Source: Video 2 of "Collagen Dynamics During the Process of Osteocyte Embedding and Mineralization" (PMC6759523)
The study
The authors isolate primary bone cells from the skull (calvaria) of 7 to 8 day old transgenic mice and film them in osteogenic medium (ascorbic acid and beta-glycerophosphate), a culture used to produce mineralised bone nodules over about two weeks. They follow collagen and cells over time. The mice carry type I collagen tagged with GFP; a red reporter for preosteocytes/osteocytes used elsewhere in the study is not shown here.

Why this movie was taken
It is a shorter segment, from day 3 to day 4 of osteogenic culture, of a long recording that runs to day 16.7. Left panel: GFP-collagen, widefield fluorescence in grey, brighter where there is more tagged collagen. Right panel: DIC of the same field, showing the cells. Images were taken every 30 min with a 20x objective, using the best-focus plane of five. The clock is in days; scale bar 40 µm. The long recording's GFP images were gamma adjusted (0.5), which makes faint signal easier to see.

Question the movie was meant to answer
What do the cells and the collagen do during this early day of culture, and how do the two relate in space and time?

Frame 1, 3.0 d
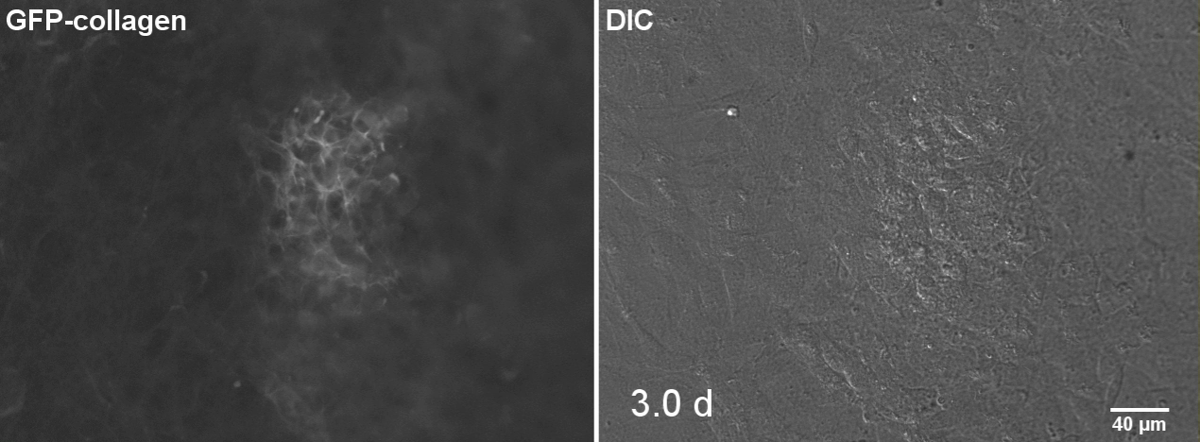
Calvarial osteoblast-lineage cells are starting to build bone matrix in one local patch, where they have condensed into what is probably an early bone nodule. From other work, these cells fold type I procollagen in the ER, where ascorbate supports proline hydroxylation, then secrete it for trimming, fibril assembly and crosslinking. Beta-glycerophosphate supplies phosphate for mineralisation, usually much later than day 3, and some cells eventually become embedded as osteocytes.

At day 3 the GFP-collagen already forms a honeycomb roughly 100 by 140 µm. Its strands meet at brighter nodes and enclose dark spaces about 15 µm across, the size of cell bodies, so the collagen probably lies between and around cells that it already partly encloses. At the same site DIC shows crowded cells, probably stacked in layers, with short bright edges that suggest membrane ruffles. Cells to one side are flatter and more elongated, with only faint collagen fibres, which suggests that dense matrix assembly goes with local condensation or differentiation. The hazier, rounded signal may be collagen still inside producing cells, or matrix out of focus; the gamma-adjusted intensities should not be read as amounts.

The coming day tests whether this network grows by new deposition at its edge, thickens in place, or is pulled and reshaped by moving cells.

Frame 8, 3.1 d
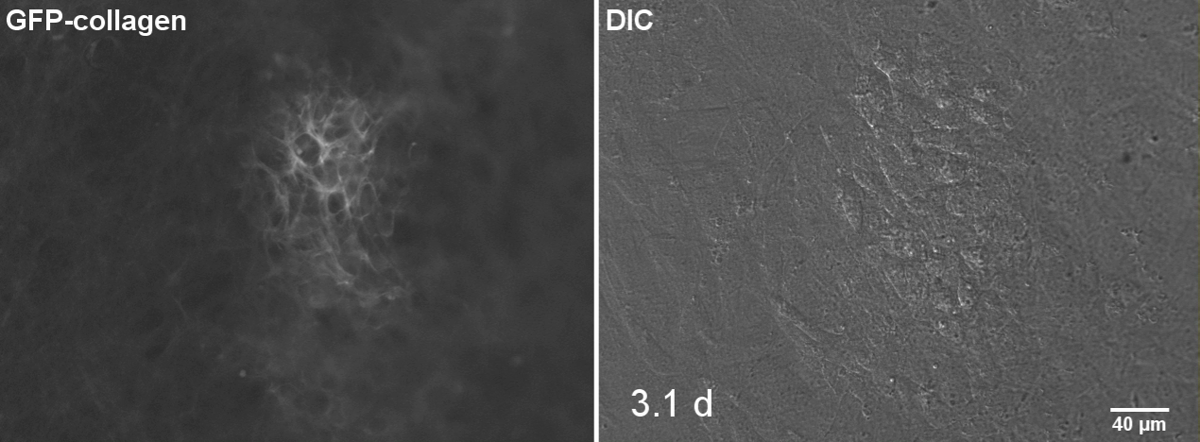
The osteogenic cells are reshaping the collagen network within its existing footprint, with no clear spread into the flatter cells alongside. Over about 3.5 hours, the strands around two cell-sized spaces in the upper and middle patch become more continuous and distinct. These spaces persist while finer links around them rearrange, and strands lower down become more drawn out along the patch. Holes that persist while their borders shift suggest a deformable fibre network, probably pulled by cells through integrins and actomyosin while new collagen is added. The sharper strands could also partly reflect a change in focal plane, so deposition is not proven.

Short, bright collagen bodies near the upper and outer edges shift and mostly disappear within the first two hours, and faint rounded outlines beside the network change shape from frame to frame. These are probably collagen-containing cells or cell-borne aggregates, more mobile than the fibres. DIC shows the crowded cells changing texture throughout, so the cells appear to turn over their positions faster than the main collagen meshes do.

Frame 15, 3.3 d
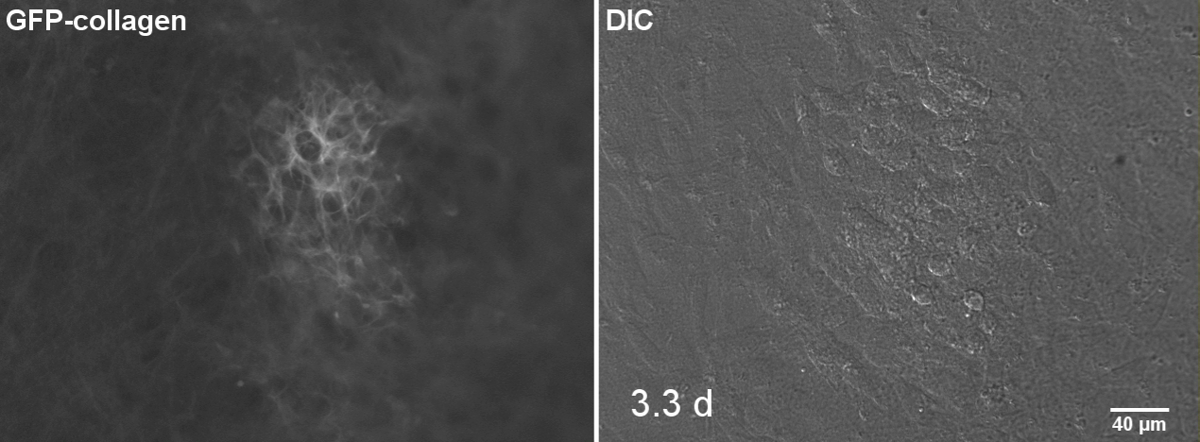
The patch is remodelling by infilling and modest growth: the osteogenic cells keep the main collagen frame while fine strands subdivide the matrix around it. The large upper cell-sized space and the one below it hold their places for about 3.5 hours, but thin strands now cross or overlie both. In the lower and right-hand parts, the drawn-out strands give way to smaller rounded meshes, and fine loops become clearer along the upper margin. New fibrils are probably being added while cells pull existing ones into new paths, although a small focus shift could also reveal strands. The fibrous area gains about a fifth, extending roughly 10 µm at several edges.

The cells are far less settled, and they round in two ways. In the upper patch, smooth spheres appear and are unrecognisable by the next frame; such brief rounding suits mitosis, so the matrix-forming population may still be proliferating, though no daughter pair is resolved here. Near the lower end, two granular rounded cells stay close to the same sites for at least 1.5 hours, which is more than a brief mitotic rounding and could mean weak adhesion or stacking on other cells. The bright body inside the upper space disappears early, while the fibres around it stay, consistent with mobile cell-borne collagen.

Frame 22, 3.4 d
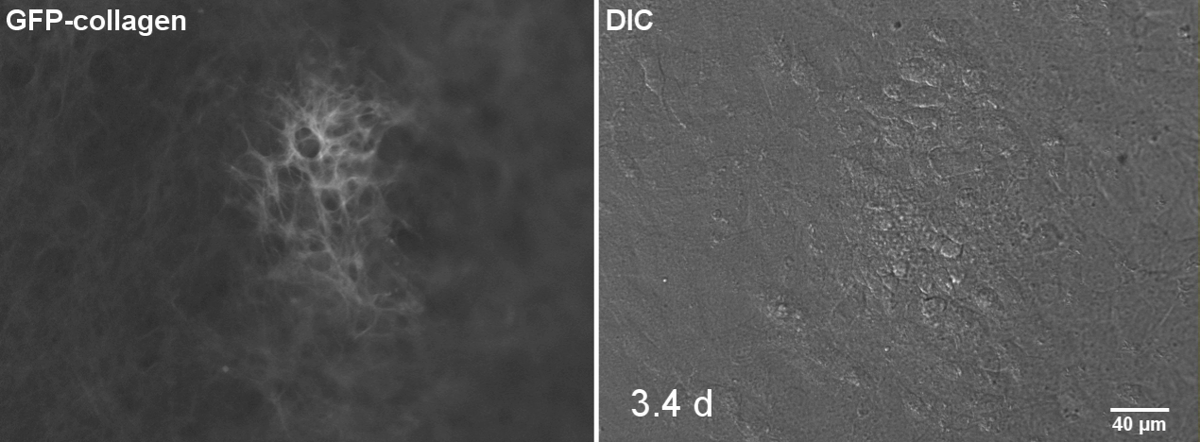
The osteogenic cells now appear to be bundling collagen. Over about 3.5 hours, the loose small meshes of the lower patch give way to a long cable running from below the second cell-sized space to the patch's lower end, with side strands joining it. The cable emerges mainly in the first half of the interval and then holds its course. Cells pulling fibrils into alignment would explain this better than deposition alone, though added fibrils or a focus shift may contribute; in other cells, growing fibrils bundle along existing ones and curved fibrils straighten as if under tension (PMC12012225).

Both cell-sized spaces stay in place. The several strands crossing the upper one thin out until one curved bar remains, leaving a smaller opening beside a larger one, so part of the infilling endures as a partition. Along the upper margin, fine strands become drawn out and radiating, as tension would produce, and extend about 10 µm.

The cells remain more changeable than this frame, with one exception: of the two rounded cells near the lower end, one flattens in the second half but the other stays recognisable throughout. Just above the patch, a smooth sphere is replaced within half an hour by two rounded cells about 25 µm apart, which then spread. One cell has probably divided there, although cleavage itself falls between frames.

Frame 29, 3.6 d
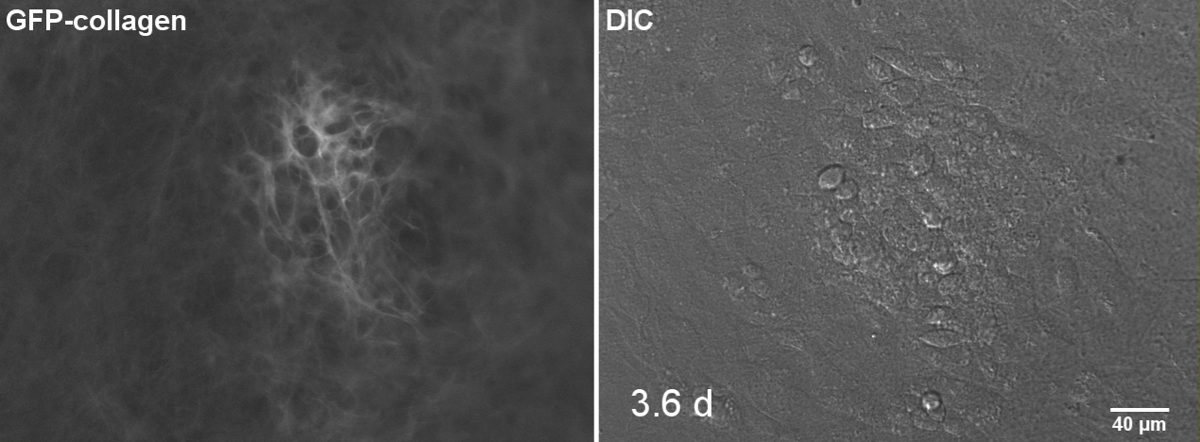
The cell condensation becomes more rounded and crowded while the collagen beneath it behaves like a tensioned, increasingly organised scaffold. In the second half of this interval, cells pile up as granular, rounded bodies and spread over the patch margin on the side of the elongated cells, as expected of a nodule becoming multilayered. Meanwhile the long cable keeps its course and becomes more continuous, and the fine tangle at its lower end resolves into a few strands running along it. Meshes beside the cable open into clearer, cell-sized spaces. Another oval space appears beside the persistent upper one early on and remains. Cells probably bundle fibrils by traction and push or hold gaps open with their bodies; better focus may add to the sharpness. The dense network gains only about 10 µm, mainly at its lower end.

Below the patch, two smooth touching spheres appear in one frame where no round cell stood half an hour before, and both have lost that form an hour later, which suits daughters just after cleavage. At the patch margin a touching pair differs in size and is harder to read. Rounding also occurs outside the collagen, so it is not tied to matrix assembly. Near the lower end, a rounded cell still holds nearly the same site; if it is the same cell as before, it has been round for about 8 hours, far too long for ordinary mitosis.

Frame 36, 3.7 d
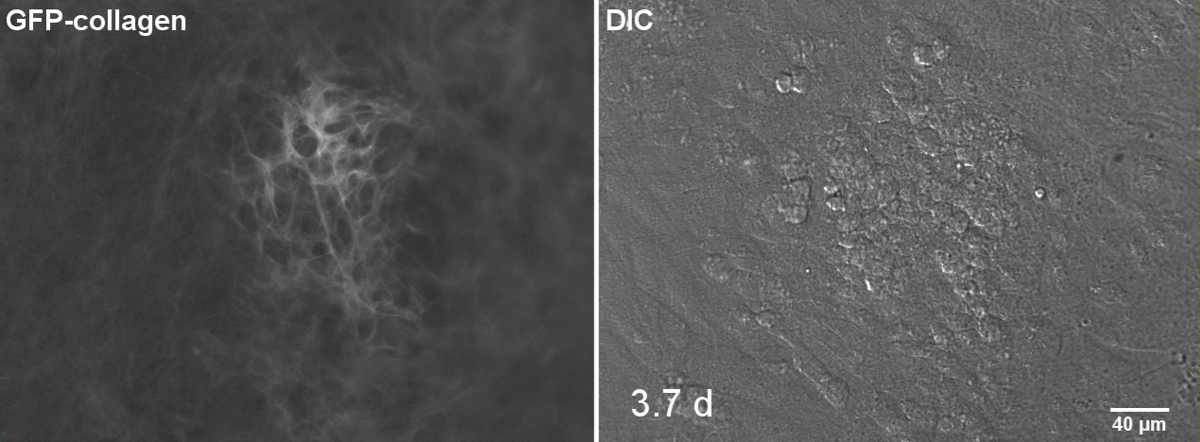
The cell mound widens while the collagen under it holds its architecture. Over about 3.5 hours the granular, rounded cells pile into a continuous cobbled mass and spread from roughly 125 to 180 µm across; a general rise in DIC contrast exaggerates this a little, but the new rounded cells at the margin are plain. The collagen does not follow: the upper cell-sized spaces and the long cable stay in place, and the dense network gains almost no width. Cells therefore accumulate faster than dense matrix, whether by division, arrival from outside or stacking. Collagen change is mostly at the cable's lower end, where drawn-out strands give way to shorter, looped links, probably as cells redirect their pull, though focus could contribute.

A smooth sphere about 18 µm across appears among the crowded cells and is gone by the next frame, when two small adjoining outlines lie near its site; this suits mitosis, but the daughters cannot be followed. About the same time, a compact refractile body with tiny fragments beside it appears within the crowd and keeps that form for hours, which suits a dying cell or its remains. Late on, a small group of rounded cells lies apart from the patch margin, probably having moved outward, yet no collagen strands visibly follow it.

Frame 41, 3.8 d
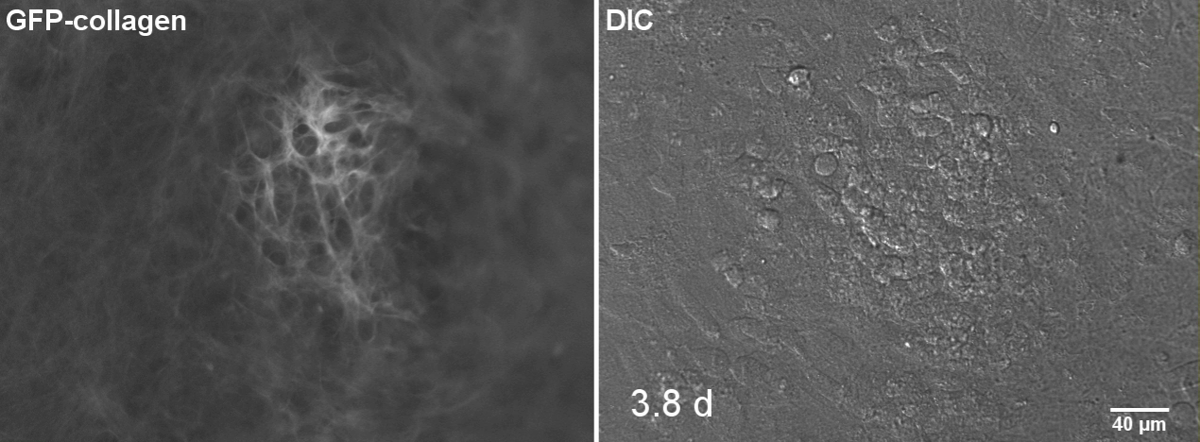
The osteogenic cells go on widening their mound over a collagen scaffold that is now nearly fixed. Over about 2.5 hours the upper spaces and the long central cable keep their places and course, and side strands still curve around oval gaps along the cable. A compact hub at its lower end, present before, becomes slightly brighter than the rest of the patch, probably because cells gather fibrils there or add to them. Much of the late brightening is shared by the whole field in a single frame step, however, so it reflects imaging rather than secretion. A fibre route that lasts this long amid moving cells suggests many attachments and inter-fibre contacts, perhaps with early crosslinks.

The rounded cells beside the patch margin move about 15 µm farther outward, and the collagen edge does not follow, so their grip on this network is probably weak. Smooth spheres appear briefly, one within the patch mid-interval and another at its margin now, again suiting mitosis without proving it. Above the patch, a touching pair separates, touches again, then leaves one rounded cell visible, so contact alone is poor evidence of division. Cells at the upper margin look flatter and better spread.

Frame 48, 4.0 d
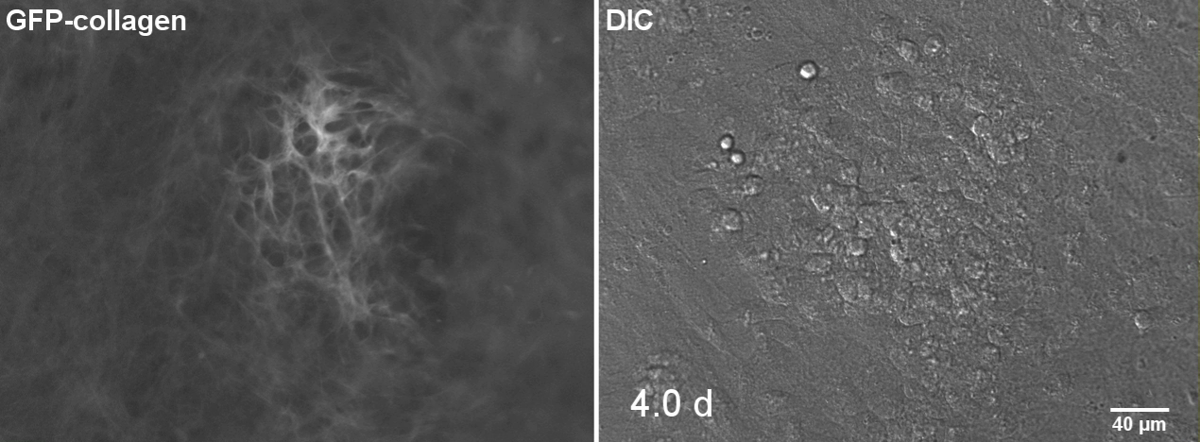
The collagen outlasts the cell arrangement around it: over about 3.5 hours the bright meshes, cell-sized spaces, central cable and lower hub all stay put while the cells over them regroup. Crowding thins somewhat over the upper patch, where cells look flatter, but stays high over the lower patch, and granular cells now reach well beyond the dense collagen on the side of the elongated cells. Cells have probably spread, changed level or moved outward. The dense network itself does not enlarge in this interval, so the mound's outer cells stand on sparse matrix.

Outside the patch margin, one cell probably dies. A smooth, swollen-looking cell is followed within half an hour by a blebbed cluster at the same site, then by small, highly refractile bodies about 10 µm across, which suits apoptosis better than division. The two bodies separate to about 24 µm and come back together within single frame steps, as loosely held remnants might, without ever spreading. The rounded cell above the patch also becomes compact and refractile. Rounding at the margin can therefore lead to death as well as division, and some of these cells may be detaching, which could also explain why collagen did not follow them outward.

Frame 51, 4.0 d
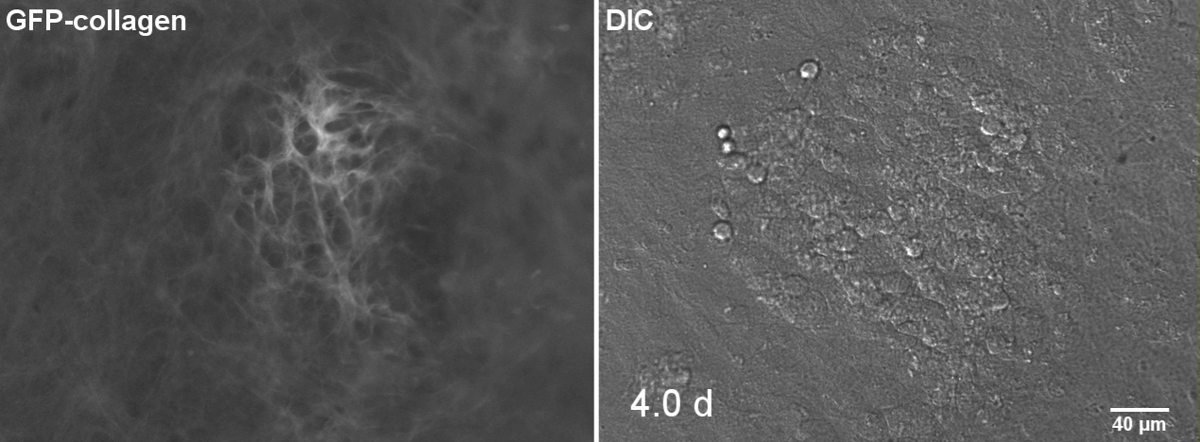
The collagen scaffold holds still while its cells keep rearranging. Over about 1.5 hours the upper cell-sized spaces, the central cable and the lower hub keep their places, with only small shifts in fine strands near the hub. Cells and matrix therefore share a site but move at different rates: fibres are probably held by many attachments, so no single cell's movement reshapes the net quickly. Granular cells show again over and beside the upper patch, so the flatter look there was brief and may have been a change of level.

Outside the margin, the two small refractile bodies stay nearly touching, 10 to 12 µm apart, without spreading, which suits apoptotic remains better than daughter cells. Two neighbours become rounder and smoother, probably loosening their adhesion, though their fate is unresolved.

Across this day, cells reorganise a local collagen network that lengthens and widens only modestly, while the mound of rounded cells roughly doubles in width and overruns it. Permanent embedding and mineralisation are not shown.

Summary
Osteoblast-lineage cells secrete type I collagen, which assembles into fibrils outside the cell; the cells probably then arrange these by traction. At 3.0 d, GFP-collagen forms a local honeycomb among crowded cells, probably an early bone nodule. By 3.3 d its meshes are subdivided, its outline is slightly larger and a cell-sized upper space is distinct. From about 3.4 to 3.6 d, loose lower meshes give way to a long cable, suggesting bundling under tension. The cable then keeps its course to 4.0 d, while a hub gathers at its lower end. The dense network grows modestly, by roughly a quarter in area, mostly by 3.7 d. From about 3.6 d the cells pile into a rounded, probably multilayered mound that roughly doubles in width to about 215 µm and overruns the dense collagen. Some cells round briefly and probably divide; others become blebbed or refractile and probably die. Permanent embedding and mineralisation are not seen.

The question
The movie answers this partly. Cells and bright collagen share a site from the start (3.0 d), and cells keep rearranging while collagen becomes a more continuous, aligned network (3.3 and 3.6 d). In time they are only loosely coupled: cell arrangement changes almost completely between frames, whereas collagen settles, remodelling most before 3.6 d and little afterwards (3.7 to 4.0 d). In space the match loosens as the cell mound widens faster than the dense collagen, which is plain by 3.7 d and strongest at 4.0 d. Cell traction is the likely cause of reshaping, but individual cells cannot be matched to strands. A single focal plane, adjusted intensities and one whole-field brightness step near 3.8 d prevent new deposition from being separated cleanly from rearrangement or imaging.

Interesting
First, the upper cell-sized space, about 20 µm across, persists from roughly 3.1 d to the end, though strands cross it by 3.3 d and one partitions it by 3.4 d. It could be a long-term cell niche, even an early lacuna, or a gap through which cells pass. Persistence is fairly certain, occupancy unknown. Confocal stacks with membrane, nuclear and osteocyte reporters would tell.

Second, from 3.6 d the rounded cells extend past one side of the bright patch without a matching dense network. Cells may pile up first and deposit matrix later, or differ in maturity. The spread is clear, its source is not: division, arrival and stacking are all possible. Nuclear tracking with photoconvertible collagen could separate cell sources and new matrix from old.

Third, rounding has more than one outcome. A sphere above the patch gives way to two cells just after 3.3 d, a granular cell stays round for hours, and a marginal cell becomes blebbed and then small refractile bodies (after 3.8 d). Division and apoptosis are likely, but whether weak matrix attachment causes the death is a guess. Live nuclear, caspase and annexin V reporters, with integrin blockade or caspase inhibition, would test this.

